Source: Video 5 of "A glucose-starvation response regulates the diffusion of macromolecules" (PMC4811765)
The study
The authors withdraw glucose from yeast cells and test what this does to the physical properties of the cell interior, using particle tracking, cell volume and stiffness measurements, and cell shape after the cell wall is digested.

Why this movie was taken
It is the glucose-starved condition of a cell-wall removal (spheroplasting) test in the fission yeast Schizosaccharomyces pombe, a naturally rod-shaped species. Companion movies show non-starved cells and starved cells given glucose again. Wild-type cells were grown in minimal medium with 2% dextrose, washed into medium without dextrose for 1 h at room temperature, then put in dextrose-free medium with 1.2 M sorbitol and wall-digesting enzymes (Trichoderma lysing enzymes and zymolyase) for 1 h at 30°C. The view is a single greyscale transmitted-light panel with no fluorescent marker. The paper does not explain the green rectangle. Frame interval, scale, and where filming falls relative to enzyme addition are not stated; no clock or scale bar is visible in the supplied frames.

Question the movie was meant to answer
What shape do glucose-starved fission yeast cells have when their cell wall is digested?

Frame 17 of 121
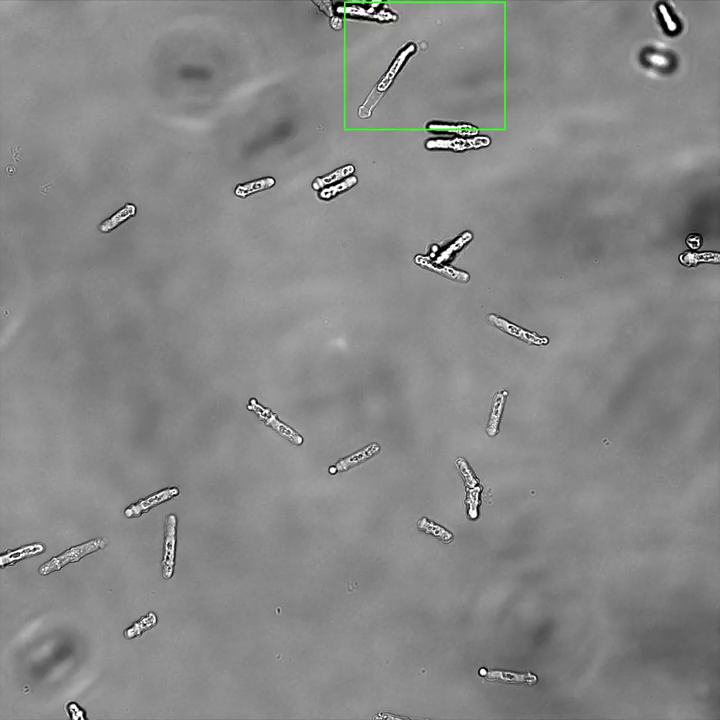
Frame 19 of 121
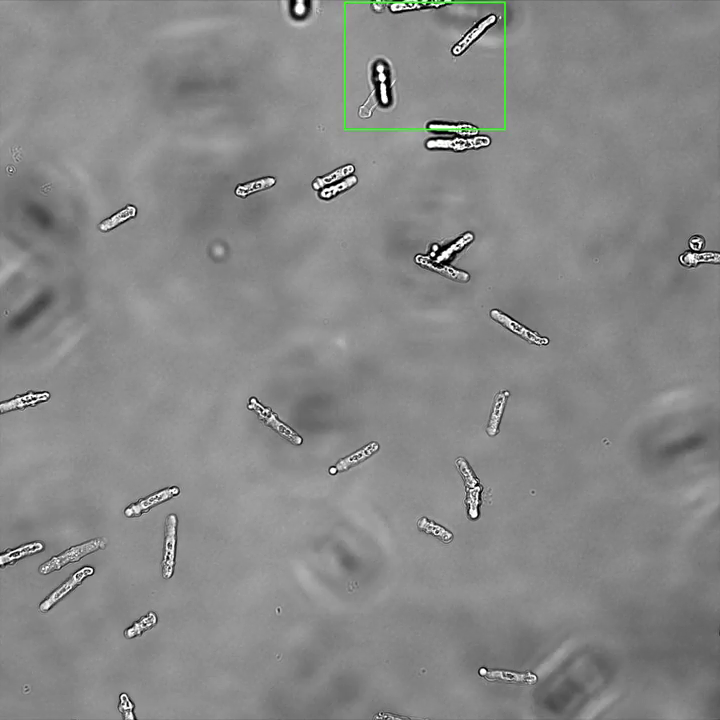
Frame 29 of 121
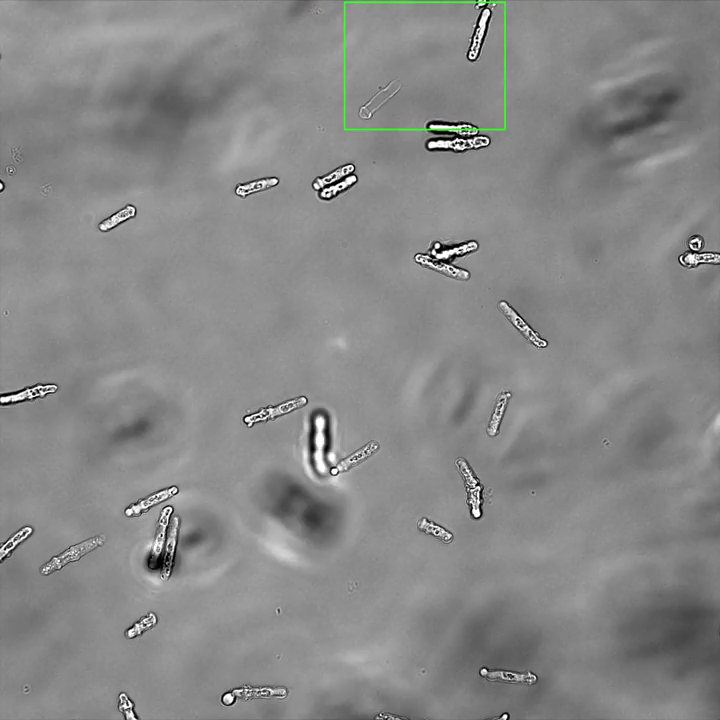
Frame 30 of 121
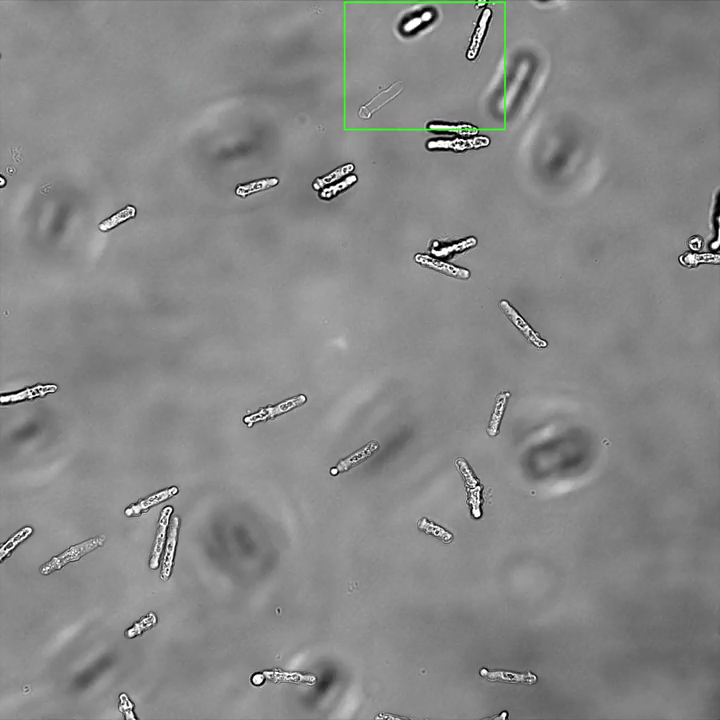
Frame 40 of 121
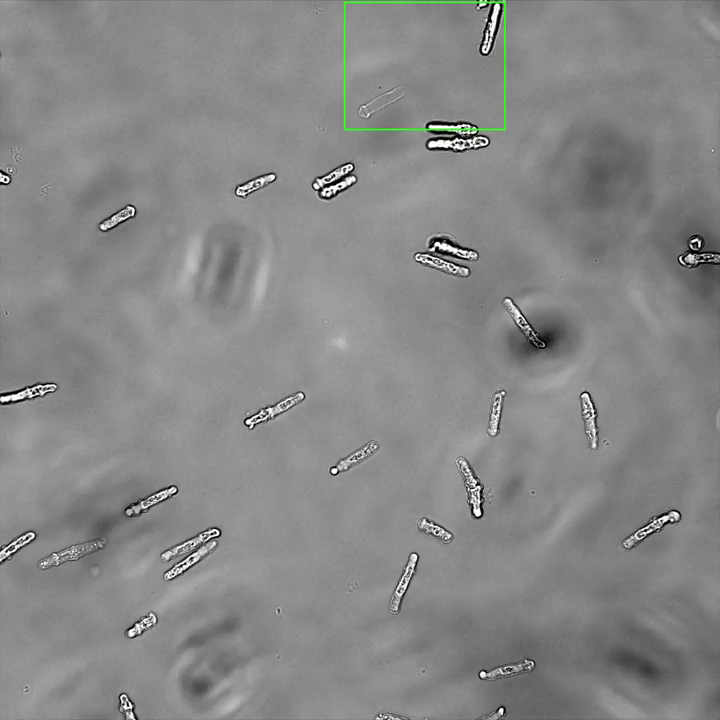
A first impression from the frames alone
A settled rod abruptly loses its internal granule pattern and stops pivoting, with no visible bead or shape change. Seen: in frames 1-14 this cell has a smooth, bright part and distinct dark-rimmed granules toward its collared end. From about frame 18 the interior is an even, fine stipple, and it stays that way to frame 121. Length and outline barely change and no extruded body is visible. The cell also pivots through frames 1-17 and then holds almost the same angle. The notes missed this. Inference: the membrane may have become permeable through a tiny breach, making a second ghost-like cell. Alternatively, the vacuoles fragmented or the cytoplasm reorganised while the cell stuck down more firmly. If it is silent lysis, rod counts would include dead cells held by wall and overstate solid-like cytoplasm. The change falls in the same interval as the boxed exit and the top-border lysis.

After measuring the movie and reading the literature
Settled yeast rod did not visibly lyse
A starved fission yeast cell suspected of silently dying kept a dark granule cluster and a strong outline; its granules changed in appearance over several frames, but whether the cell rolled or its contents rearranged cannot be told.

First, what could not be tested: no dye, cytosolic marker, vacuole marker or z-stack exists for this movie, so neither membrane integrity nor the cause of a texture change can be proved. Everything below concerns one cell.

Glucose-starved fission yeast settle on glass while enzymes digest their walls. The first reader proposed that one settled rod silently lysed near frame 18, losing its granules as it stopped pivoting. The rod does pivot, then holds about 30 degrees from frame 19, and no bead appears. A dark granule cluster nevertheless remains in every crop examined to frame 121, though paler and more finely divided. Nothing happens at frame 18: neighbouring-frame correlation is 0.98. There is a smaller, lasting change earlier, around frames 13-17 and strongest at 15 (before/after correlation 0.89), followed by slow drift.

Is it lysis? In Video 4, two of two measured rods that lyse while still rod-shaped lose edge contrast (from about 0.67 and 0.72 of background to about 0.9) and shed debris at a tip. The target's edge stays at 0.51-0.58 through frame 60, and its rim remains dark later. In this movie, a lysing bead and an emptied wall also lose contrast visibly. These controls have limits: both rods were non-starved, interior contrast did not reliably report lysis, and in one the interior changed before the edge. A slow leak is unlikely, not excluded.

Why did the granules change? Rolling or tilting is plausible, because the step coincides with a pivot and the plain tip later comes into sharper view. But several measurements speak against it as the whole answer: earlier pivots of 11 and 19 degrees left the pattern almost unchanged, the tip change came later at a fixed angle, and drift continued after the cell stopped. Granule or vacuole rearrangement in an unlysed cell is therefore nearly as likely. Five other rods that could be followed also drift, with correlations of 0.69-0.91 against 0.82 for the target, so its change is not exceptional.

The source paper shows rods in Fig 6D but reports no per-cell texture in the passages read. The nearest opened paper, PMC4850707, describes rod-shaped energy-depleted spheroplasts leaving their walls. This cell gives no evidence that dead cells inflate the rod count. The abrupt granule loss is not real; a modest granule change is, with cause unknown.

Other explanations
1) Slow rearrangement, fragmentation or fading of vacuoles/granules in an unlysed cell, about 40%. FOR: a lasting step localised to the granule zone, earlier pivots without such a step, paler granules, drift after the angle is fixed. AGAINST or missing: coincides with a pivot; no marker. 2) Silent permeabilisation or ghost formation, about 5%. AGAINST: in Video 4 lysis A edge brightness rises from 0.66-0.68 (frames 8-17) to 0.81 (22) and 0.90 (38); lysis B from 0.70-0.74 to 0.82 (30) and 0.91 (34); both show debris at a tip. Whole-interior correlation falls to 0.09-0.37 in both, but stays 0.79 or more in the target to frame 55. In this movie the top-border bead loses its dark rim within about two frames and the emptied wall is nearly invisible. LIMITS: the controls are 2 non-starved cells; interior SD and dark percentile did not reliably report lysis; in lysis B the interior changed (26-28) before the edge (29), so a slow leak is not excluded; absolute edge level is not diagnostic, since other rods here sit at 0.55-0.9. 3) Global focus or decoding artefact, about 5%: debris and a fixed mark keep a steady SD when nothing passes, though rod G also changes at 14-18.

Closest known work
Nearest opened: PMC4850707 (Munder et al.): energy-depleted S. pombe keep a rod shape after wall removal, with bright-field movies, calcofluor checks and cell bodies leaving wall sheaths. Same phenomenon; per-cell granule change was not in the passages read. PMC6857596 (opened): long-starved S. pombe give cylindrical protoplasts that leave the wall; dead cells excluded by phloxine B in the motion analysis; multi-day starvation. PMC4811765 (source; opened). PMC3240611 and PMC9282455 not opened (search results only): round spheroplasts; vacuole fission under hypertonic and metabolic stress in budding yeast. Left as new: nothing established, only one cell with a granule change of unknown cause.

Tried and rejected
Abrupt event at frame 18: rejected. Lysis-type edge loss: not seen in the target, seen in 2 of 2 controls. My earlier statement that the 14->15 step merely equals the 3->4 pivot step is withdrawn: by single-step correlation they are equal (0.92), but only the 14->15 step lasts. Other rods are weak controls: on the frame-10 reference, correlations fell to 0.75 (A, frame 46), 0.91 (C, 46), 0.72 (F, 46), 0.88 (E, 38) and 0.69 (G, 46), against 0.82 for the target (46); G itself fell from 0.90 to 0.70 over frames 14-18; D was unusable because its reference frame was spoiled, and some A and E frames failed registration. Failed calls: no output (8), syntax error (14), misplaced crops (27). The fixed-mask survey (22) was discarded. Tracked strips are about 2.5 px off axis, corrected before interior measurements.

